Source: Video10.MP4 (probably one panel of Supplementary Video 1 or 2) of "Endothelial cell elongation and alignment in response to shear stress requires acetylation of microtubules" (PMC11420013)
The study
The authors culture human endothelial cells (aortic or umbilical vein), keep them static or expose them to laminar shear stress, and test the part played by microtubules and their acetylation using drugs and CRISPR inactivation of HDAC6 or αTAT1.

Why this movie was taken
The EB3-GFP movies were used to monitor microtubule growth under the treatments and to choose drug doses. The movie carries no treatment label. The set includes DMSO, taxol, nocodazole, colchicine, tubacin, 5z-7-oxozeaenol, and loss of HDAC6 or αTAT1, each static or after 48 h of flow; this cell's condition is unknown. Green is transfected EB3-GFP, a marker of microtubule growth. Single panel, spinning disk confocal; per the methods, one image every 2 s for 2 min (61 frames), denoised. No clock is printed. Scale bar 20 µm.

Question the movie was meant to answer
Where in the cell does EB3-GFP signal appear, and does it move over two minutes, and if so in what directions?

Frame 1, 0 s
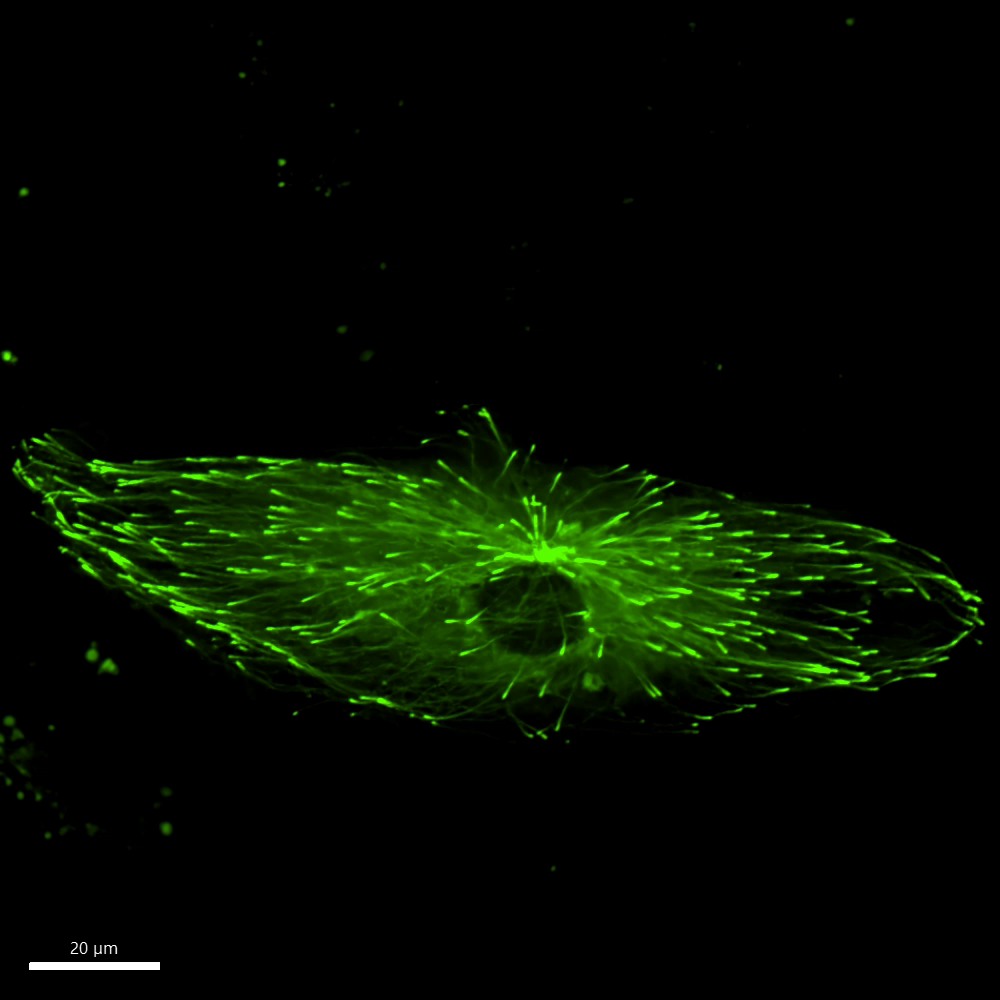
This endothelial cell is building microtubules from a centre beside its nucleus, and EB3-GFP marks where they grow. Microtubules are polar tubes of tubulin: minus ends are often anchored at the centrosome, while plus ends add GTP-tubulin and alternate between growth and shrinkage. From other work, EB3 recognises the young lattice just behind a growing plus end and loses its binding sites as the nucleotide state matures, giving a comet with a bright front and fading tail. A shrinking or paused end carries little or no EB3, so the movie will show where and in which direction microtubules grow, but not acetylation directly.

At this moment hundreds of comets fill the cell, so many plus ends were growing just before the frame. They radiate from an intense focus at the nuclear edge, probably the centrosome, and most have their bright fronts outward, predicting growth toward the periphery. Along the long flanks and tapered ends, comets align with the cell margin. Fainter EB3-GFP along the filaments suggests weak lattice binding, perhaps from overexpression, and the nucleus largely excludes the protein.

So many comets argue against strong microtubule depolymerisation. The study's labelled compilation shows this same cell as the static tubacin panel, so its elongated shape is not a response to the 48 h of flow. Tubacin inhibits HDAC6 and raises acetylated tubulin in other cells (PMC2877100), which EB3 does not report.

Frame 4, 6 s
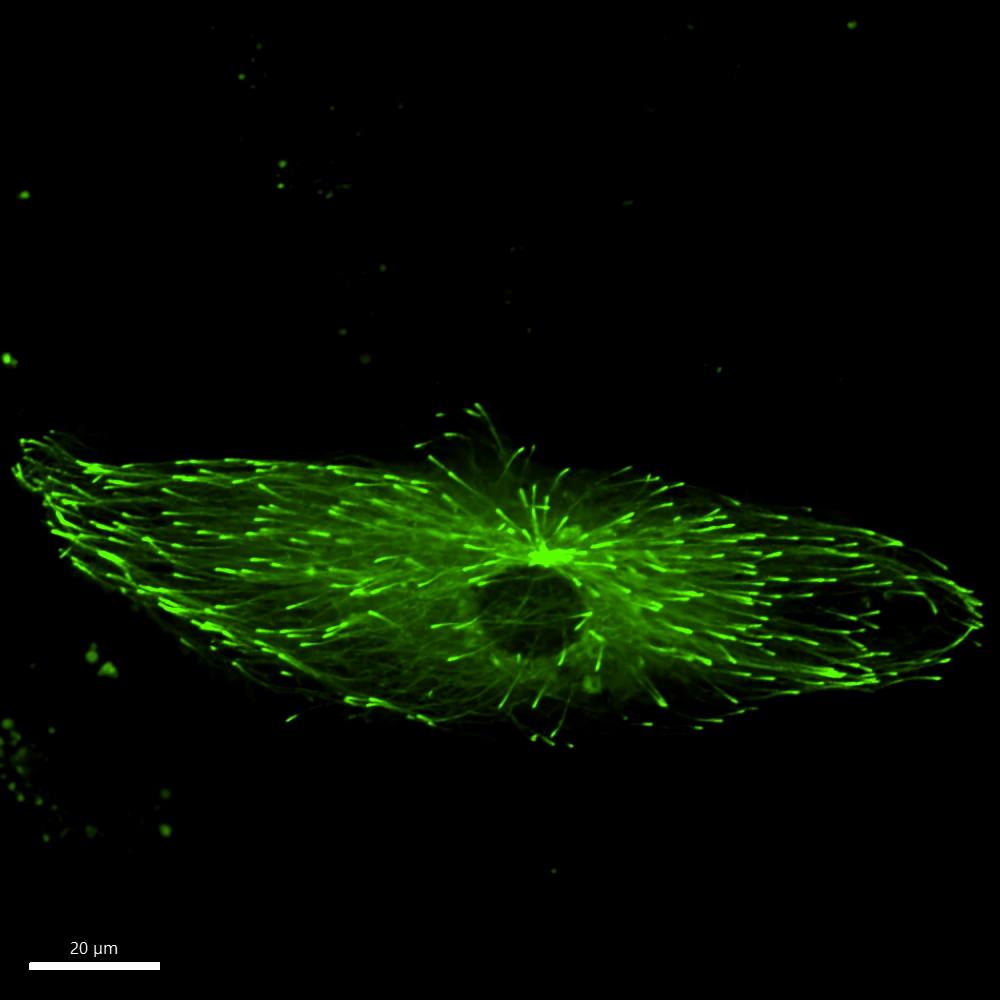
The microtubules are growing outward from the centre beside the nucleus, so the direction predicted from comet shape now holds as movement. On the two sides of the nucleus, EB3-GFP comets advance in opposite directions, each toward its own cell end, and short comets above the focus move away from it. This divergence cannot come from the slight drift of the field. Comets that can be followed move roughly 1–2 µm in 6 s, about 0.2–0.3 µm/s, similar to interphase plus-end growth in other cells. EB3 itself is probably exchanging rapidly: the patch moves because tubulin adds at the tip while older binding sites mature behind it.

Near the margin, comets run along the cell's edge toward its tapered ends, so growth there probably follows the edge or existing microtubules. The focus stays bright, suggesting continued nucleation. Steady growth argues against treatments that freeze plus ends, but not against low doses or altered acetylation.

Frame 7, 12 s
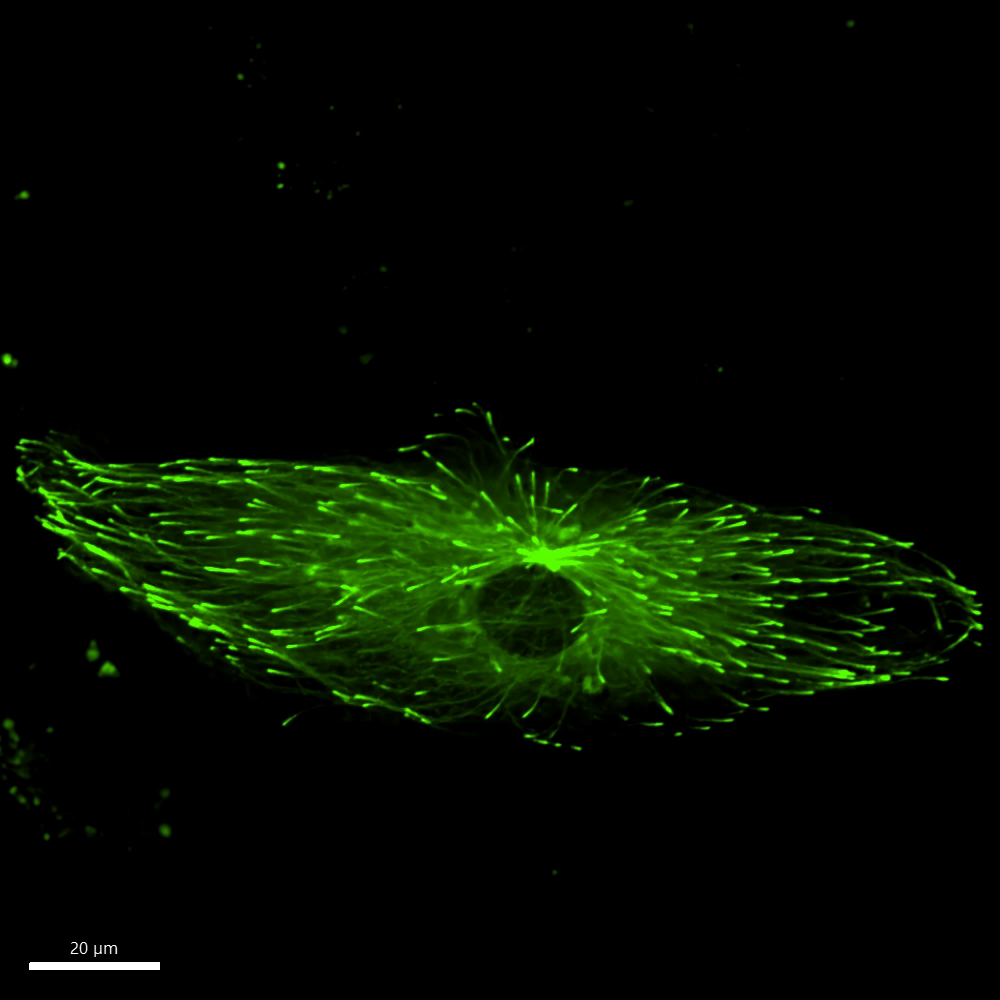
The microtubules keep growing outward without visible slowing, and most plus ends that can be followed persist through these 6 s, so few leave the growing state mid-cell. Along the lower flank, thick EB3-GFP patches advance about 2 µm toward the tapered end, roughly 0.3–0.35 µm/s. Their movement argues against fixed cortical or adhesion sites. They are probably several plus ends growing side by side along a microtubule bundle, which would keep polarity uniform in that arm.

Short comets between the focus and the nearest cell edge also move away from the focus, supporting it as a source, although individual nucleation events cannot be resolved. Beyond it, comets in the small protrusion bend sideways as they advance, so the edge or its actin probably deflects growing ends rather than stopping them. One isolated comet at the opposite margin, below the nucleus, advances only about 1 µm in 6 s (0.16 µm/s, about half the speed in the arms), so it perhaps meets more resistance there.

Comet density looks unchanged, suggesting that new growth roughly balances ends that pause or shrink.

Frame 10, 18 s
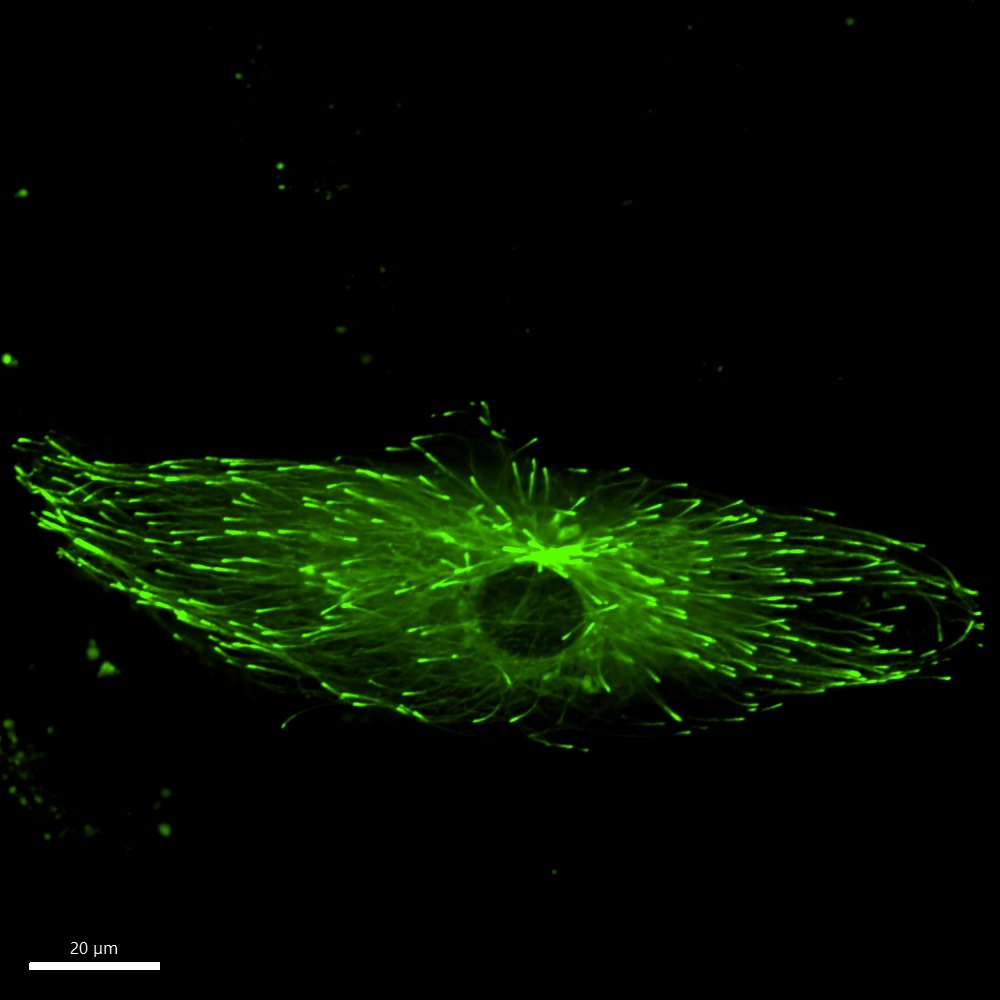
The microtubules keep extending at a steady pace, but growth now looks uneven along the cell. Comets in the arms and along the flanks advance about 1.5–2.5 µm in 6 s (0.25–0.4 µm/s), whereas EB3-GFP at the two extreme ends moves much less. Plus ends probably slow or pause where the cortex blocks them, and departing ends are replaced by arrivals, so those zones stay bright. The isolated comet at the margin below the nucleus slows to about 0.4 µm in 6 s yet keeps EB3, which fits slow growth under resistance better than shrinkage.

Several additional comets appear within a few micrometres of the centrosomal focus, as expected if it keeps launching microtubules, though rescue or ends entering the focal plane could also explain them. One comet that came in from beside the nucleus now runs along the nuclear rim, away from the focus but curving with the nucleus, so this microtubule is probably growing around the nucleus. The overall array remains divergent and dense, without visible net loss.

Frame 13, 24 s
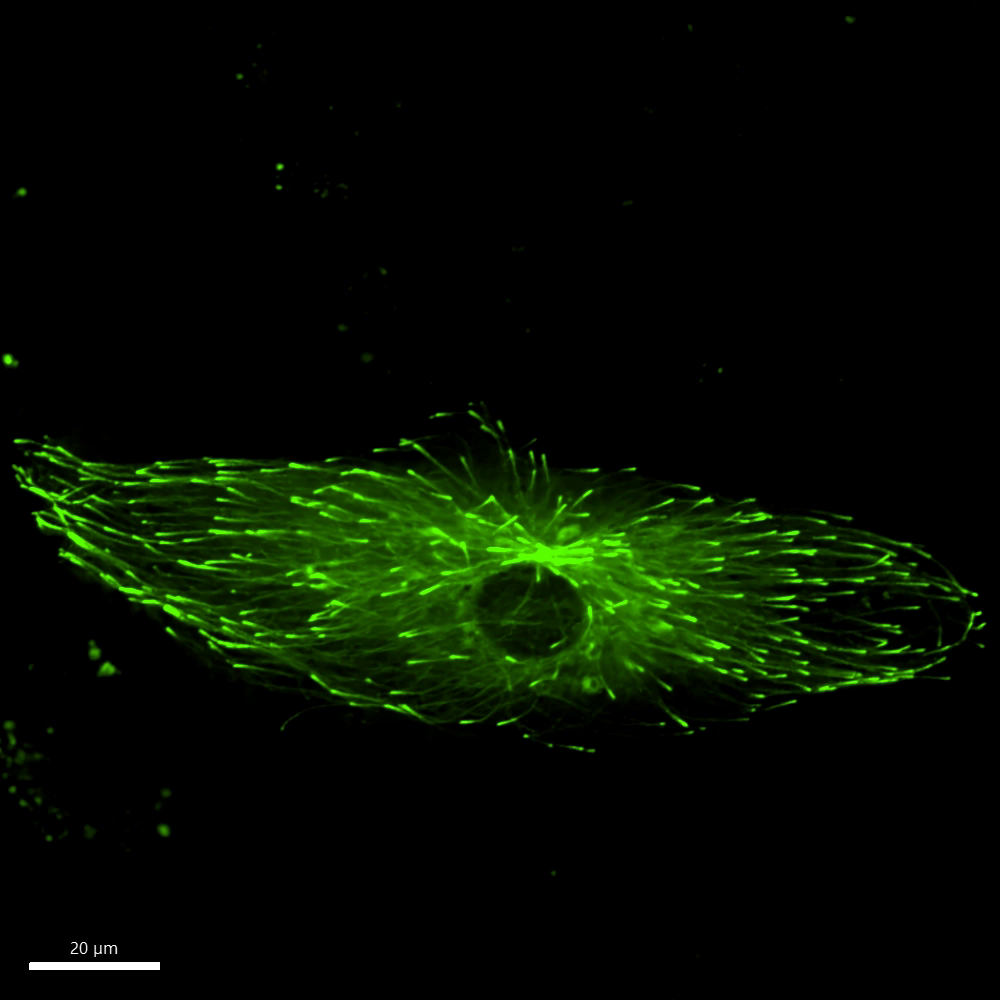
The microtubules continue to grow outward from the centre, and now a few ends at the margin visibly stop growing. The isolated comet on the margin below the nucleus loses more than half its EB3-GFP within about 4 s, leaving a dim tip that gains at most about 0.4 µm, while its curved filament keeps its position. The slow growth under resistance proposed earlier has therefore probably become a near-pause: with little new GTP-tubulin, the EB3 sites mature and EB3-GFP falls off, whereas a catastrophe with rapid shrinkage should have pulled the filament back. Another comet, at the edge above the focus, also dims with little advance, although leaving the focal plane could do the same.

Away from these edges, growth is unchanged. Comets beside the nucleus and along the flanks on either side advance about 1.5–2.3 µm (0.25–0.4 µm/s), still toward opposite cell ends. Thick comets project from the focus in both directions, so its output appears to continue. Growth arrest is thus local, probably caused by the cell edge, rather than a change across the whole array.

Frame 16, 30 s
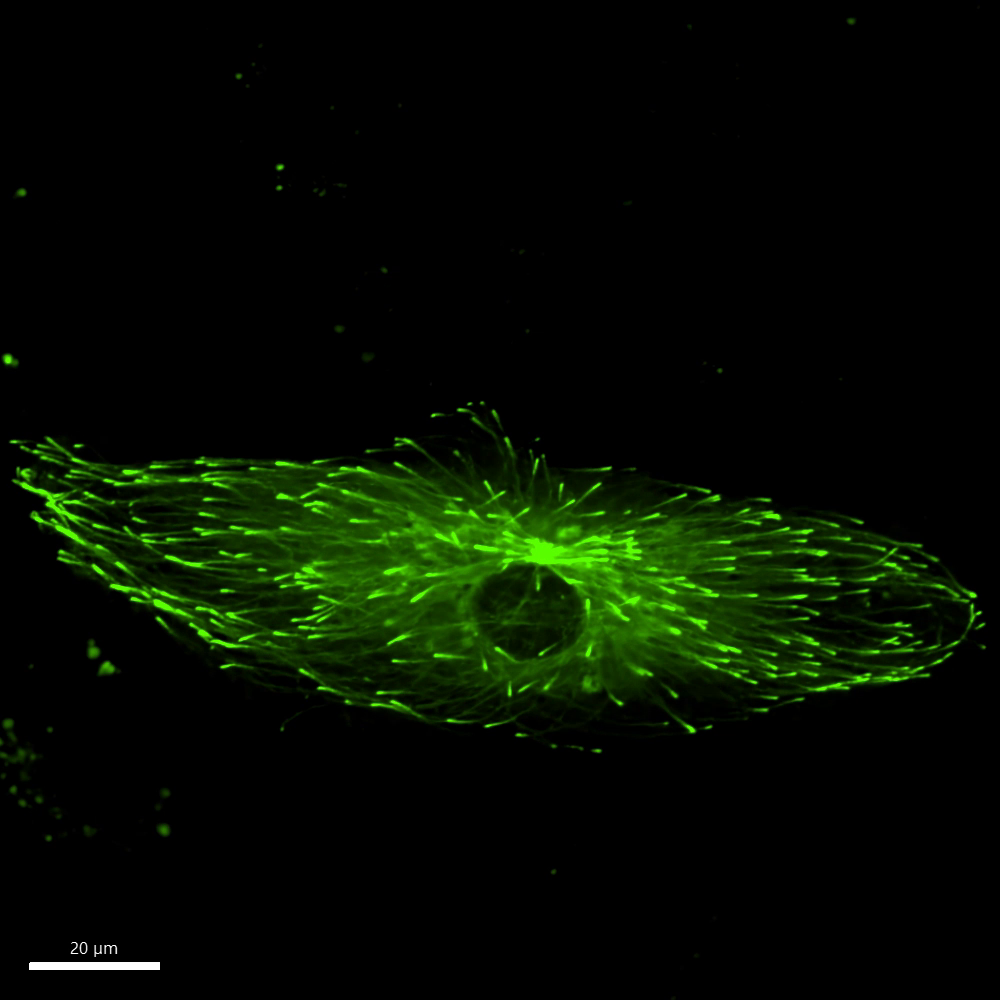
The microtubules keep growing outward, and a group launched from the centrosomal focus is now pulling clear of it. Thick comets on both sides of the focus have moved about 1.5–2 µm apart from it in opposite directions, leaving a more compact bright core. Ends that leave at nearly the same time would give this, whether by chance or in a burst; single launches are still unresolved.

Several EB3-GFP comets now stand at the nuclear edge farthest from the focus, and their directions differ. Two point toward the nearest margin. One is the comet seen earlier on the nuclear rim, which has kept growing around the nucleus at about 0.35 µm/s, so at least this end reached the far side by that route. Another moves about 2 µm along the rim toward the cell's long flank instead of outward, so the nucleus probably diverts some ends sideways.

The dim filament at the margin below the nucleus has not retracted, which strengthens the case for a pause rather than catastrophe. A comet on the margin beyond the focus also dims without clear advance. Elsewhere, flank comets still cover roughly 1.5–2 µm in 6 s (0.25–0.35 µm/s), so growth continues unslowed away from the edge.

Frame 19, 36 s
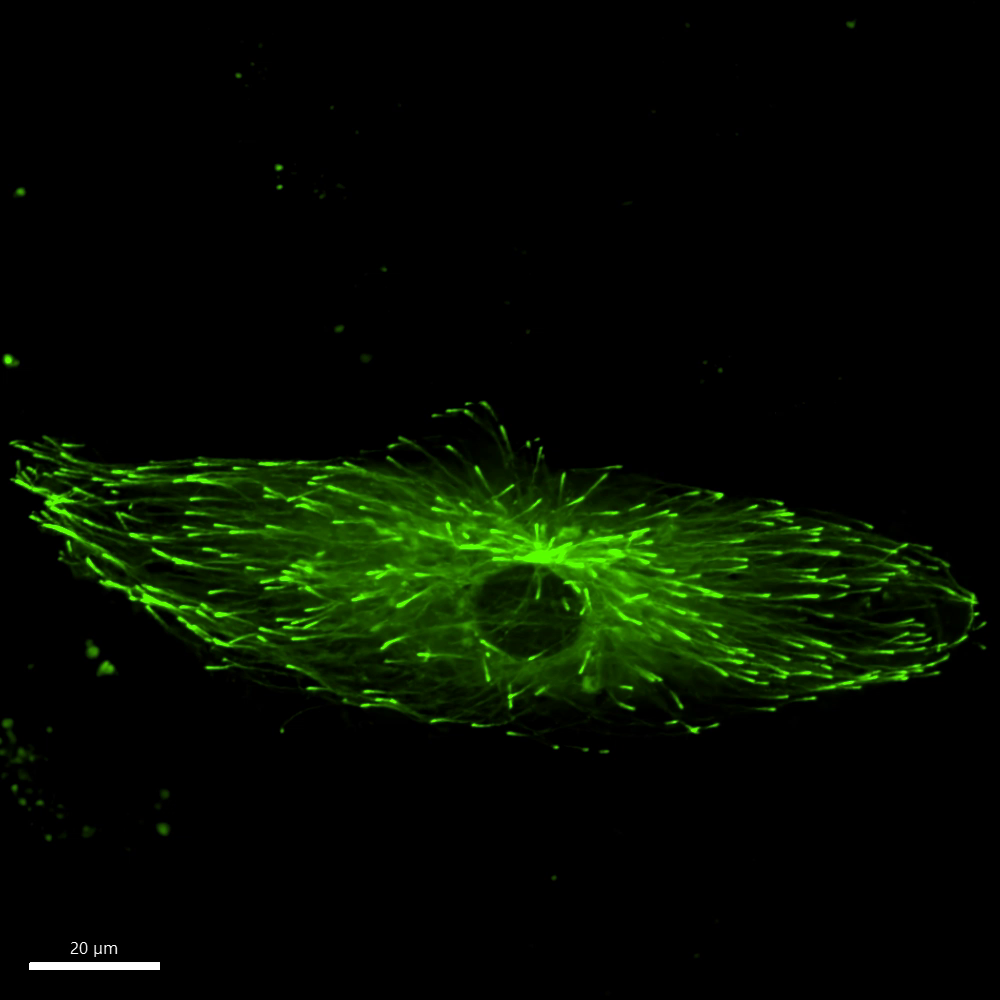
The centrosome keeps sending out microtubules. The compact core seen at 30 s is drawn out again into streaks on both sides of the nucleus, with thick EB3-GFP comets advancing outward ahead of them. The number of new ends appearing near the focus is no higher than before, so chance overlap of steady launches explains this as well as a wave would.

At the nuclear edge farthest from the focus, two comets advance about 1.5–2 µm toward the nearest margin, so these are growing ends. The two on the nuclear rim also keep growing, each about 2 µm sideways along it, which supports growth around the nucleus for them.

Near the margin, outcomes differ. Below the nucleus, one comet hardly advances while its neighbour moves about 1 µm along the edge, as if contact either stalls an end or redirects it. The isolated curved filament still has not retracted, and its tip spot brightens again while creeping only about 0.2 µm, so very slow growth is as likely as a full pause. Flank comets still cover about 1.5–2.3 µm in 6 s, without a visible change in overall density.

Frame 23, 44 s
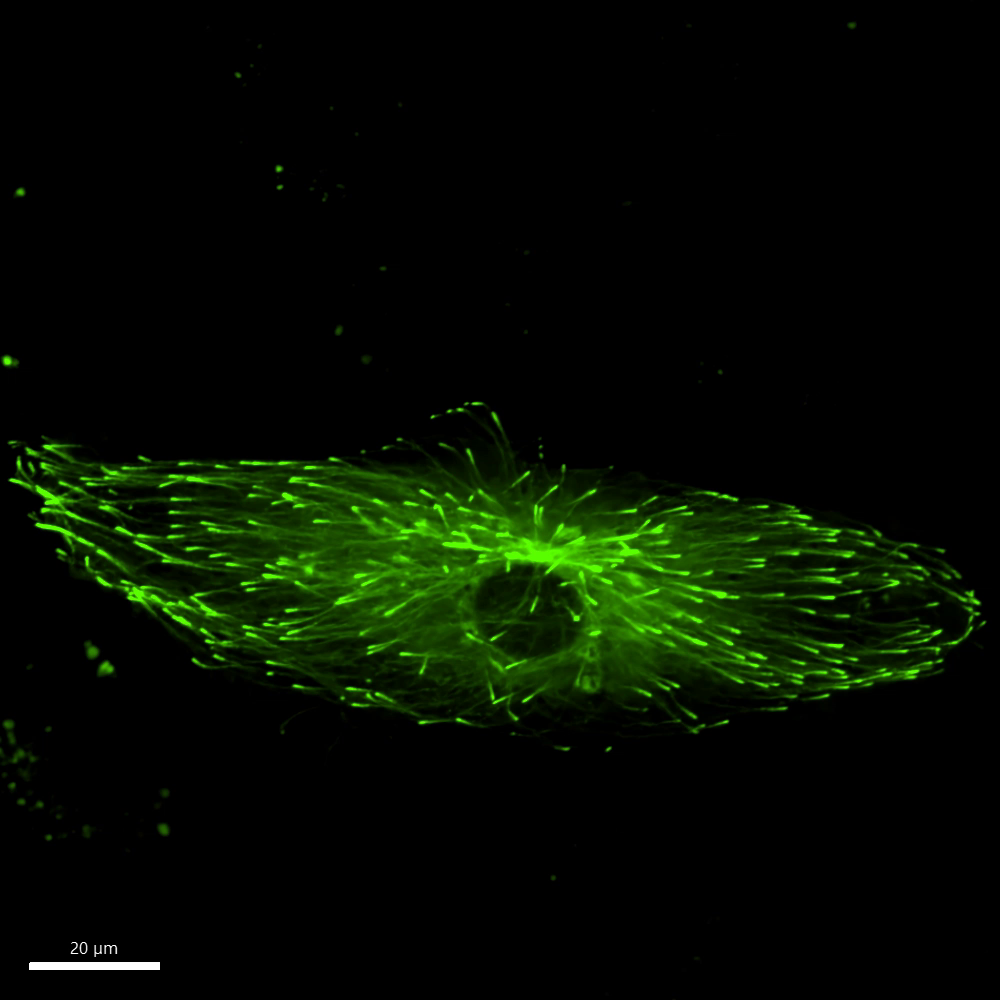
The microtubules keep growing outward at about 0.3–0.45 µm/s in the clearest comets, while more ends stop at the margin. Two ends on the far side of the nucleus have now advanced almost 3 µm in 8 s toward the nearest edge, and one reaches it, so they are fully active plus ends. Another comet lies over the nuclear shadow and has grown slowly from just beside the focus, pointing away from it, which supports a route above or beneath the nucleus. Its low apparent speed could come partly from climbing over the curved nucleus.

At the margin, the isolated filament's tip spot fades almost completely without advancing, which now favours a pause over very slow growth. Loss of focus could contribute, because the filament itself also dims. A comet at the edge opposite, beyond the focus, fades as well. In the small protrusion, however, a new comet grows about 2.3 µm into the arc taken by earlier ones, so later ends probably follow existing microtubules or the same curved cortex. Thick comets still leave the focus, maintaining supply.

